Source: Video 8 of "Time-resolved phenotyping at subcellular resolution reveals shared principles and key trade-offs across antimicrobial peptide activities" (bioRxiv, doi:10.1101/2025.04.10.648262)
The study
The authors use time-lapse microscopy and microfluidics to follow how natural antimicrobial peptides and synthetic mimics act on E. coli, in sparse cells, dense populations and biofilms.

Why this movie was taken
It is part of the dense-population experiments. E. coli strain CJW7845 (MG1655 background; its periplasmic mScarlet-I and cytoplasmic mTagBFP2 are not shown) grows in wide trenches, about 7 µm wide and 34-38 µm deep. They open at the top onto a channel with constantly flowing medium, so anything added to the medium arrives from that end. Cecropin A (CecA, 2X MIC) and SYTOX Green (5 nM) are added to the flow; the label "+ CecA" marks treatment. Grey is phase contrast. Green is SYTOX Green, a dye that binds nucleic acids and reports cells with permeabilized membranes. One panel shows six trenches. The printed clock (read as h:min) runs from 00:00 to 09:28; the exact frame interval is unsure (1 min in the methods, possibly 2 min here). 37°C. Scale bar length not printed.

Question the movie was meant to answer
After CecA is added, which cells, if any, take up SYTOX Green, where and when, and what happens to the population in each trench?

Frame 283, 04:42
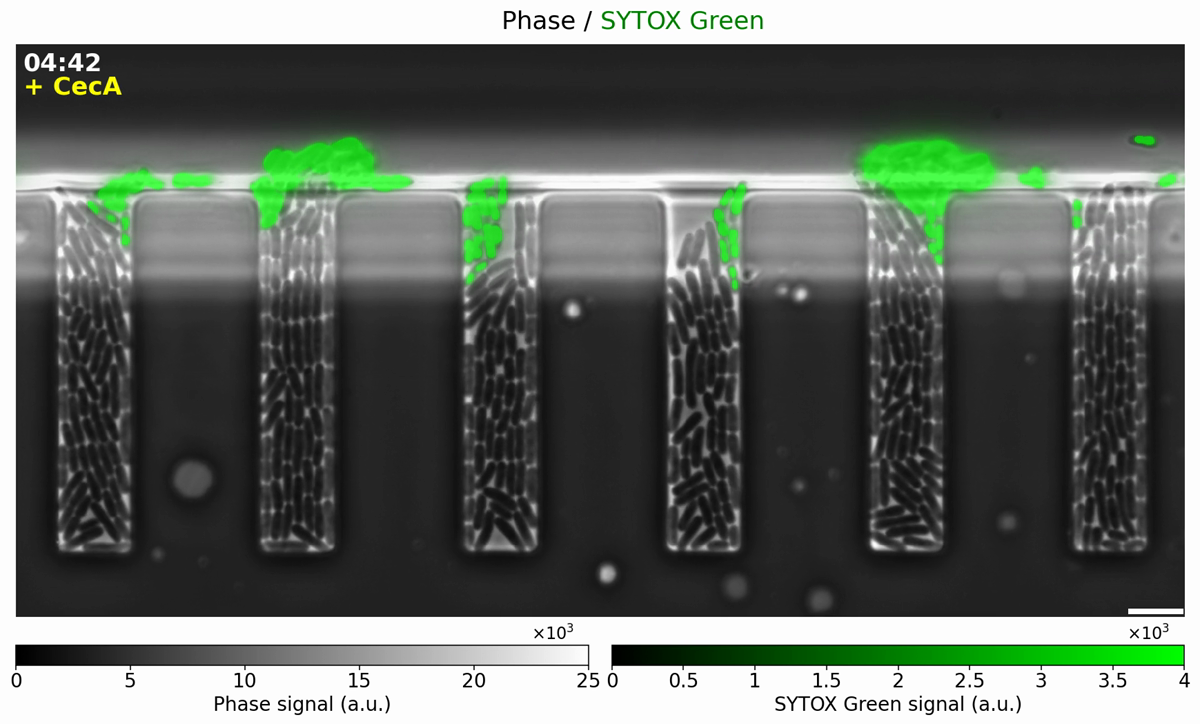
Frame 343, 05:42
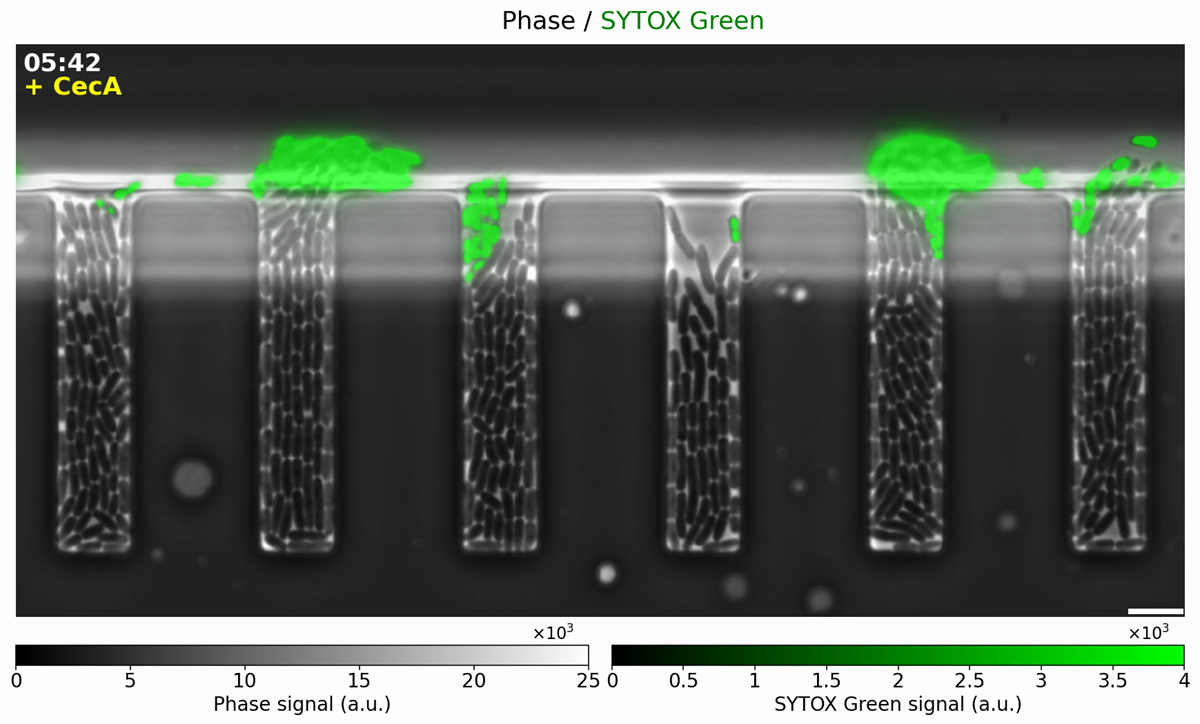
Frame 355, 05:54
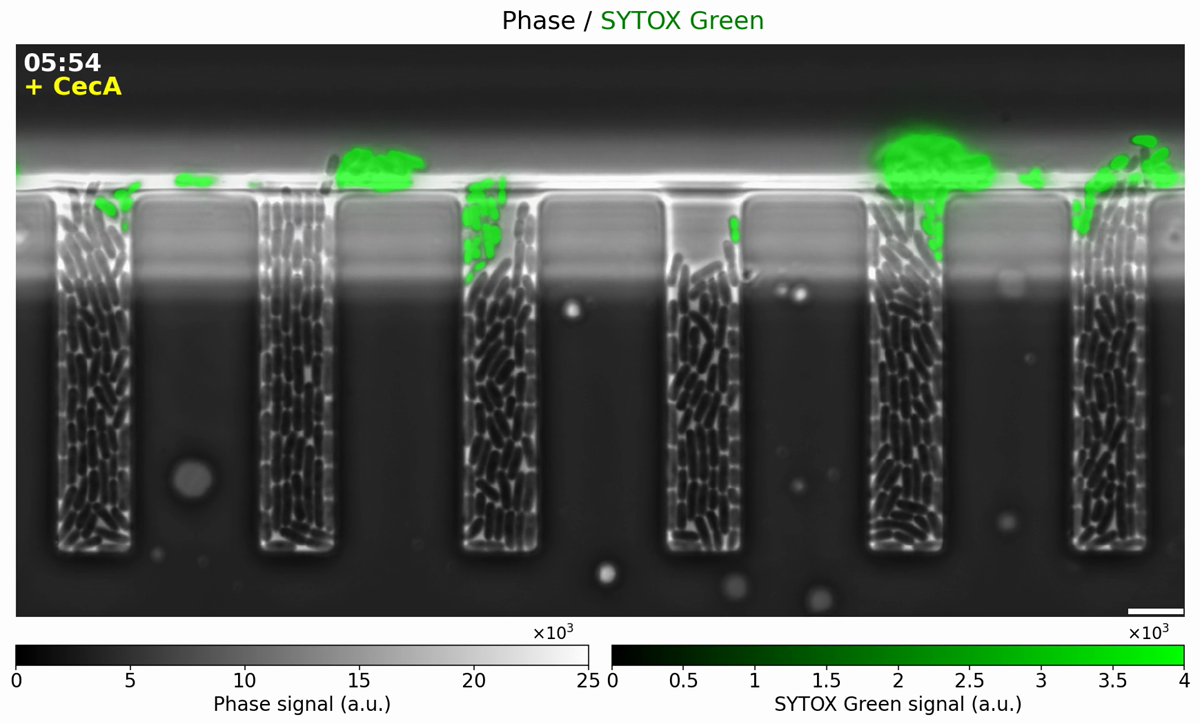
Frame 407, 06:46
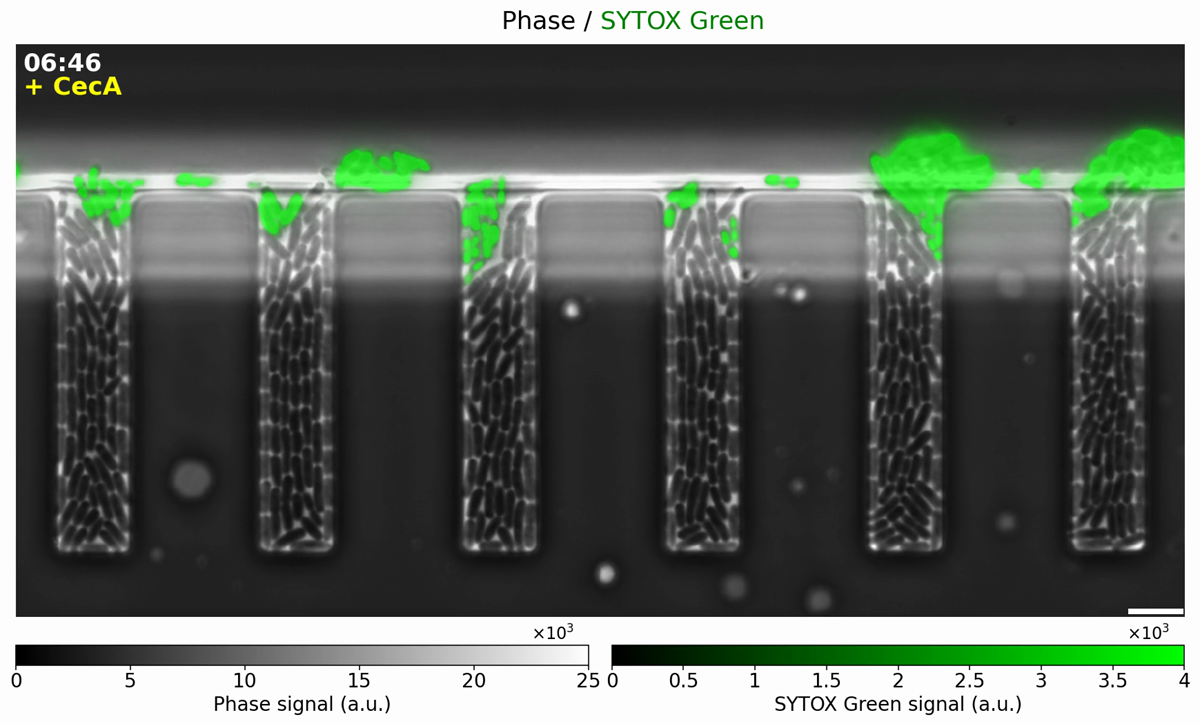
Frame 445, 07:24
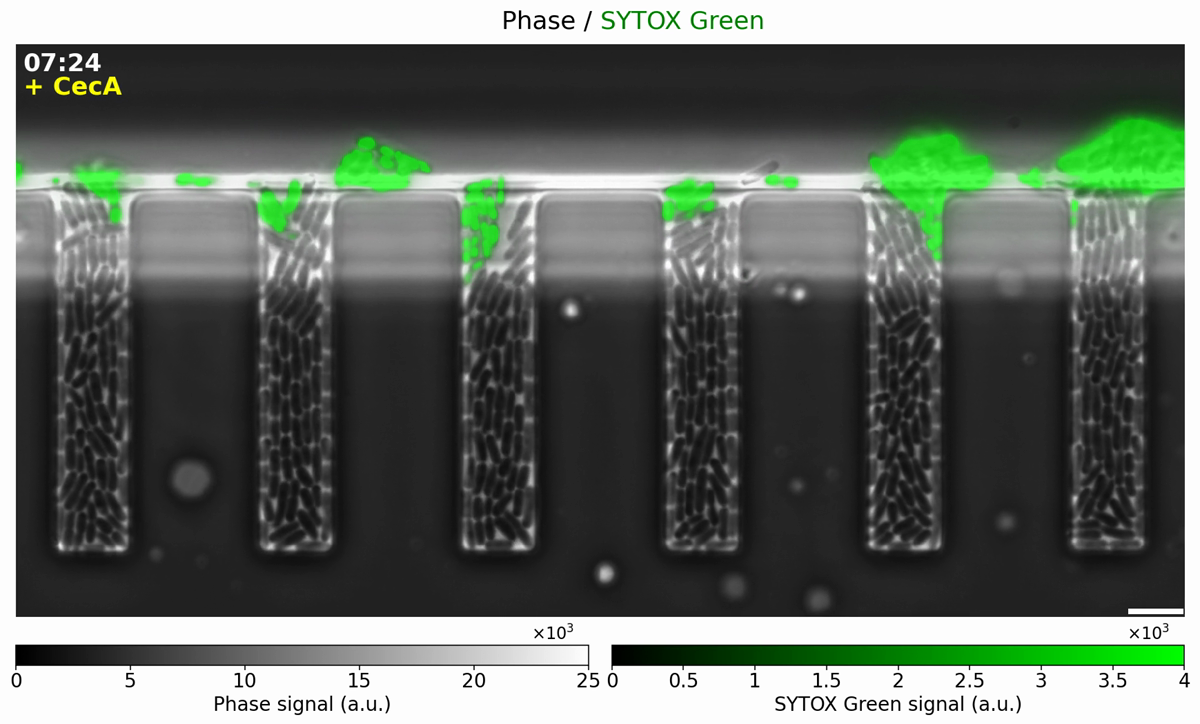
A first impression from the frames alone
The fifth cap stays about the same size for hours while its colony keeps growing, so most progeny may leave unstained. Seen: the fifth cap and wedge keep nearly the same outline from about 04:42 to 09:28 while packed unstained rods remain behind, and some emerge unstained along its upstream edge. The sixth cap does enlarge, but live files stay packed beneath it. Inference: with the roughly 60 min late doubling time in the notes, each trench should export about a trenchful of cells per hour, far more than a static cap can absorb. Either most exported cells leave before staining, dead cells shed as fast as they join, or growth under caps is throttled. The first option would make a treated colony a continuous source of apparently intact cells.

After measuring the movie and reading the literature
Unstained bacteria slip past a static dead cap
In one of six trenches under cecropin A, a plug of dye-stained E. coli kept about the same size for almost five hours while the colony below grew at an unchanged rate and pushed out roughly seven plug-areas of cells, mostly with no dye visible as they crossed the mouth; the movie cannot tell whether they survived.

Two things cannot be tested in this movie: whether the leaving cells survive, and the stained fraction counted cell by cell. The static cap with outflow is one trench of six.

Within that limit the first reader was right about the cap. Its area drifts from 8,877 to about 7,500-8,000 px2 between frames 281 and 561, overlapping its start by 0.74-0.89, while the sixth cap, lost near frame 280, regrows more than tenfold.

The colony beneath the fifth cap does not slow. Image velocimetry gives about 3 px/min upward motion 9-13 um below the mouth in all four time bins, and a doubling time of 47-53 min, close to earlier bins and to trench 6. The same method falls to near zero after PR-39 stops growth. Integrated over frames 283-569, about 62,000 px2 of cells leave, some 7.5 cap areas, at half a trench per hour rather than the assumed trenchful. The cap's gross in-plane gain is about 7% of that.

The stained wedge sits on the downstream side, leaving the upstream side open. Unstained rods protrude there and are gone in later frames. In 270 of 288 frames the open strip held less than 40 px of transient stain, though this measure assigns long-lasting green to the wedge. The best reading is that most cells leave without visible stain. Joining and shedding in balance is less likely, but the tall channel hides anything out of plane.

Unstained does not mean intact. After other caps broke off, five staining onsets in three trenches came roughly 6 to 30 min after exposure, with uncertain starts, whereas 21 of 24 runs of unstained objects at the lip lasted 1-2 frames. One rod in trench 2 stained within 1-2 frames, possibly pre-damaged. The paper's CecA growth map shows an arrested zone at the trench top in another strain and run; my velocity profile cannot settle this.

The LL-37 movie does not repeat the result cleanly: late growth falls, including in a trench with a small cap.

The paper already says protected cells grow and push frontline cells out, and that flow removes the excess. In what I read it does not give export, cap turnover or stain state of leavers, and its SYTOX kymograph averages across width. Protection by peptide-soaked cells is known. What is left is a measured one-trench case of a known kind.

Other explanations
1. Growth throttled under the fifth cap: rejected for this trench; rate and velocity stay near earlier values and near trench 6, and the method reads near zero when growth stops. Probability 0.03. In Video 7 growth does fall late, with and without a large cap, so the rejection does not extend to LL-37.

2. Stained cells join the cap and are shed as fast: mostly rejected in the imaged plane, where gross gain is about 7% of export. Gain sampled every 10 min misses faster turnover, and the channel is about 30 um tall, so accretion or shedding out of plane is unseen. Probability 0.12 as the main route.

3. Departing cells are already damaged or growth-arrested but not yet SYTOX-positive (5 nM dye): not excluded, and the staining delays allow it. The paper's CecA growth kymograph shows an arrested zone several um deep at the trench top, in another strain and run, to 200 min; Tac1 tracks show arrested cells leaving. Against it, after static-background removal velocity still rises toward the open fifth mouth, though narrowing by the wedge could cause that. Probability about 0.6-0.7. It qualifies the explanation and does not exclude the unstained exit.

4. Display scaling: weak stain may be hidden by the 0-4000 overlay scale; bright stain would not be.

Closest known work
Nearest opened: PMC6298785 (Snoussi 2018, passages): growth-inhibited E. coli soak up LL-37 and a growing subpopulation survives. Same: passive protection by peptide-absorbing cells. Differs: dilute cultures, no dead plug at a mouth and no outflow past it in the passages read.

PMC12467774 (2025 review, opened, passages): sequestration by dead cells, inoculum effect, spatial structure; no export measurement in the passages read.

PMC11379400 (not opened, abstract): inoculum-dependent, heterogeneous survival of Enterobacter cloacae in cecropin B; other species, no trench outflow in the abstract.

PMC9093743 (not opened, abstract): structured antibiotic responses in microbial populations through nutrient gradients.

The source preprint is closest overall. Left as new: the measured export against a static cap, and the one-sided unstained exit, in one trench.

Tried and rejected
Growth throttling under the fifth cap. Repeated frames and drift as causes. A first velocity profile that flattened near the mouth hinted at an arrested top zone; static-background removal abolished most of it, so it is dropped.

Results that count against or weaken the reading: Video 7 shows slower growth under its large cap. Trenches 2 and 4 of this movie also slow late (0.0170 to 0.0119 and 0.0161 to 0.0118 per min). The lip box saw unstained objects in only 16% of frames and green in 52%, because it is small and the cap enters it; it gives no departure rate. One channel rod stained within 1-2 frames. Near-mouth velocities rest on fewer valid windows. The transient-green measure removes persistent green by design, and its check on trenches 1, 4 and 6 used gain over a first frame, a different measure.

